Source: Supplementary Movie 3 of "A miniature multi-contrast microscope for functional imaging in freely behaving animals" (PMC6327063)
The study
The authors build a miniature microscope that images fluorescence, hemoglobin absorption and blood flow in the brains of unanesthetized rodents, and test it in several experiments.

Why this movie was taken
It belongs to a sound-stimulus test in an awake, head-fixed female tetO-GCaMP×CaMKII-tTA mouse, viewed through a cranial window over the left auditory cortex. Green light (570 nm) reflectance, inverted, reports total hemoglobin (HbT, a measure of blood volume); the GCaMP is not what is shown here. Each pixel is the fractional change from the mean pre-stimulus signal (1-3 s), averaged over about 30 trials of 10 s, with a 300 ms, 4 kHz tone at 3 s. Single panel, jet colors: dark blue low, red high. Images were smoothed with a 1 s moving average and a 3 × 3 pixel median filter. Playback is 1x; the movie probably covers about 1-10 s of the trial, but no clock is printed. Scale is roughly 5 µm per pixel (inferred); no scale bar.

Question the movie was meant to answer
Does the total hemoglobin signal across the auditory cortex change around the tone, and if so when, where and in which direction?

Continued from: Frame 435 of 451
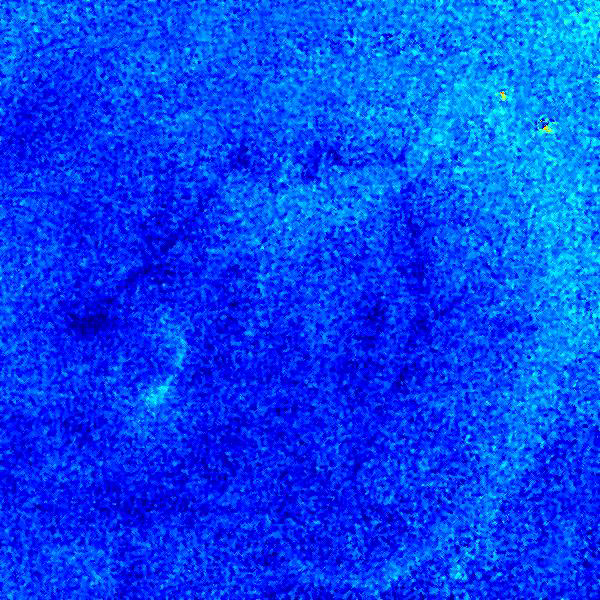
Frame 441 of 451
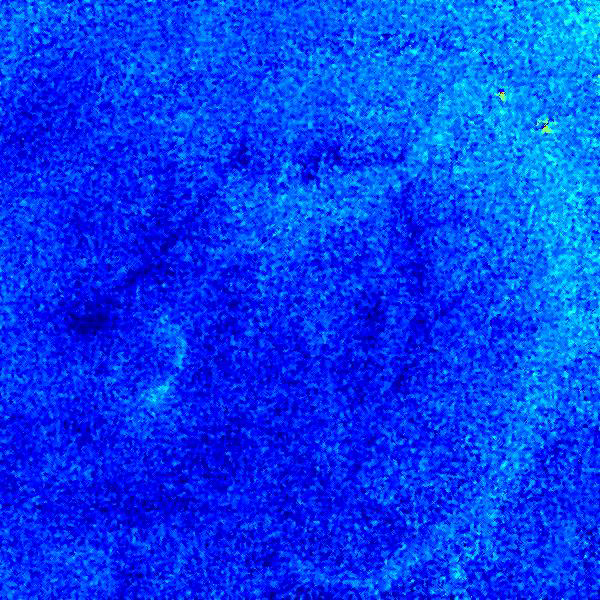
The cortex nears the low of its late blood-volume swing, about 6.8 s after tone onset on the estimated clock. Over roughly 0.12 s HbT still slips across most of the window, but at only about half the preceding rate. The curved segment gives up more than its neighbours: its thick end dims about twice as fast as the central tissue, and the diffuse halo, including the tissue just beyond that end, fades toward the level of its surroundings. This extends the same delayed decline, probably as this vessel and the microvascular bed around it keep draining.

The nearby low end of the opposite line also sinks slightly and looks a little broader, as tissue next to the vessel loses red cells too; further loss in the core may be hidden at the bottom of the display range.

The branched line near the fork's former course falls with the tissue beside it, while the outermost tissue beyond the rim hardly changes and stays comparatively high. No artery refills, so the window as a whole gives no sign of a new upswing.

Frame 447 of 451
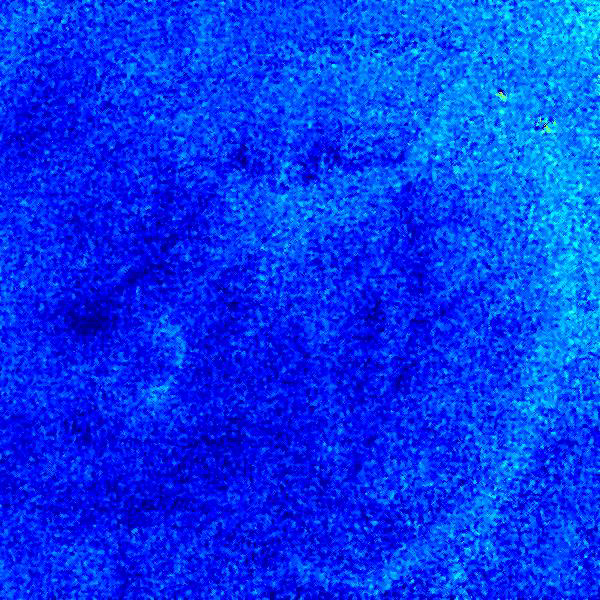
The cortex is still losing blood volume slowly across most of the window, about 6.9 s after tone onset on the estimated clock, with no sign of an overall upswing. Over roughly 0.12 s, HbT slips most in the curved segment: its thick end fades, its arc thins, and the central tissue beyond that end sinks slightly too. The delayed decline is therefore reaching the level of its surroundings, probably because this vessel and the microvascular bed beneath it are draining.

The opposite line's low end keeps its broader outline, but it lies near the bottom of the display range, so further loss there would be hard to see.

Tissue toward the rim stays high and is nearly level, while the central tissue is still falling. The window is no longer falling evenly, which would fit regional differences in vasomotion better than a uniform systemic fall, though slight brain movement or uneven illumination could contribute. No artery refills.

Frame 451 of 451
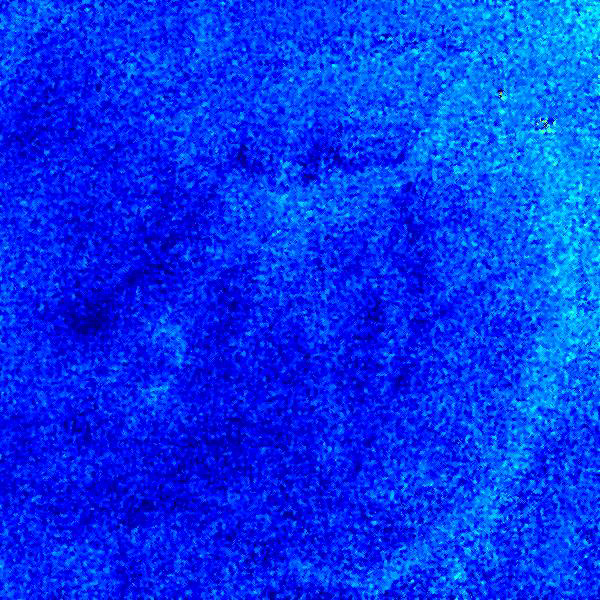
The cortex ends the recording close to the low of its late blood-volume swing, about 7 s after tone onset on the estimated clock. Over roughly 0.08 s the decline has almost stopped in the central tissue and toward the rim. The clearest loss is in the curved segment, where HbT slips at the thick end and the arc blends further into the surrounding tissue. The vessel and its microvascular bed are probably still draining slowly.

The low lines keep their contrast, and tissue toward the rim stays relatively high, with at most a very slight gain along its lower part that is near the noise.

Across the movie, the clearest tone-timed change is the increase in HbT along the branching vessels, cresting about 2 s after the tone and largely gone by 4 s. The weaker rise that followed lacked that arterial pattern, whereas the final fall left those same vessels slightly below their surroundings. Both probably reflect slow vasomotion or arousal, with a possible arterial undershoot. Because the movie stops here, it cannot show whether blood volume rebounds.

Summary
Active cortical neurons and their neighbours normally signal to arteriolar muscle, which relaxes so that vessels hold more red cells; HbT reports that volume. The auditory cortex dipped slightly to a low at about 2.3 s and was already refilling, faintly along the arteries too, when the tone came at 3 s. At about 3.9 s the rise accelerated roughly three- to sevenfold. A winding vessel and a forked trunk with side branches, probably pial arteries, gained most, and the tissue between them filled too. HbT crested near 4.9 s, in tissue slightly before the main arteries. Tissue and small branches then emptied a little ahead of the larger arteries, and the response was nearly gone by 7 s. A presumed vein gained little and showed no late filling. A weaker, diffuse rise near 8 s lacked the arterial pattern and probably reflects vasomotion, arousal or systemic change. HbT then fell across the whole window, slowing only in the last 0.3 to 0.4 s, and ended below its pre-tone level near 10 s, with tissue toward the rim relatively high.

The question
Yes: HbT rises after the tone. The increase accelerates within about 1 s, crests about 2 s after onset and is largely gone by 4 s. It is strongest along the branching, probably arterial vessels, with a broader, weaker rise between them. Frames 152 to 189 show the rise, 211 the turn and 219 to 299 the recovery. The clock is not printed, but pixel averages become uniform over exactly frames 1 to 101, which identifies the 1-3 s baseline. In the companion calcium movie neurons brighten from about 3.1 s, so the 1 s average seems to look backward; true delays are then up to about half a second shorter than these times. Calcium crests about 0.75 s before HbT, and its strongest focus lies over the outer arm's side branch, so HbT marks the supplying vessels and a wider bed rather than the neural focus alone. A slow rise precedes the tone, accounting for about a fifth of the climb from low to crest. No silent trials or other frequencies are shown, so the movie cannot prove tone dependence or reveal 4 kHz tuning.

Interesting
First, the late low lines (frames 427 and 451) follow the fork's outer arm, the winding artery and the outlying branch, all of which had dilated. This is an arterial undershoot relative to the tissue, on top of a wider fall. Confidence is moderate. The companion blood-flow movie is noisy but rises late rather than falling, so the window-wide loss may not be simple arteriolar constriction. Two-photon vessel diameters, longer trials and silent controls would test it.

Second, during the diffuse rise near 8 s, companion movies show deoxyhemoglobin above baseline and, less certainly, flow below it, the opposite of the tone response. That argues against a second functional hyperemia. A weak calcium bump precedes it, but in a different spatial pattern. Confidence is low to moderate, because each movie is scaled separately and may come from different trials.

Third, HbT began rising about 0.7 s before the tone, and the smoothing probably does not explain it. If trials came at regular intervals this could be anticipation or entrained vasomotion; rebound from the dip or pupil-linked arousal, which drives large HbT fluctuations in awake mouse cortex (PMC4922613), is at least as likely. Randomized intervals, omitted tones and pupil tracking would separate these.

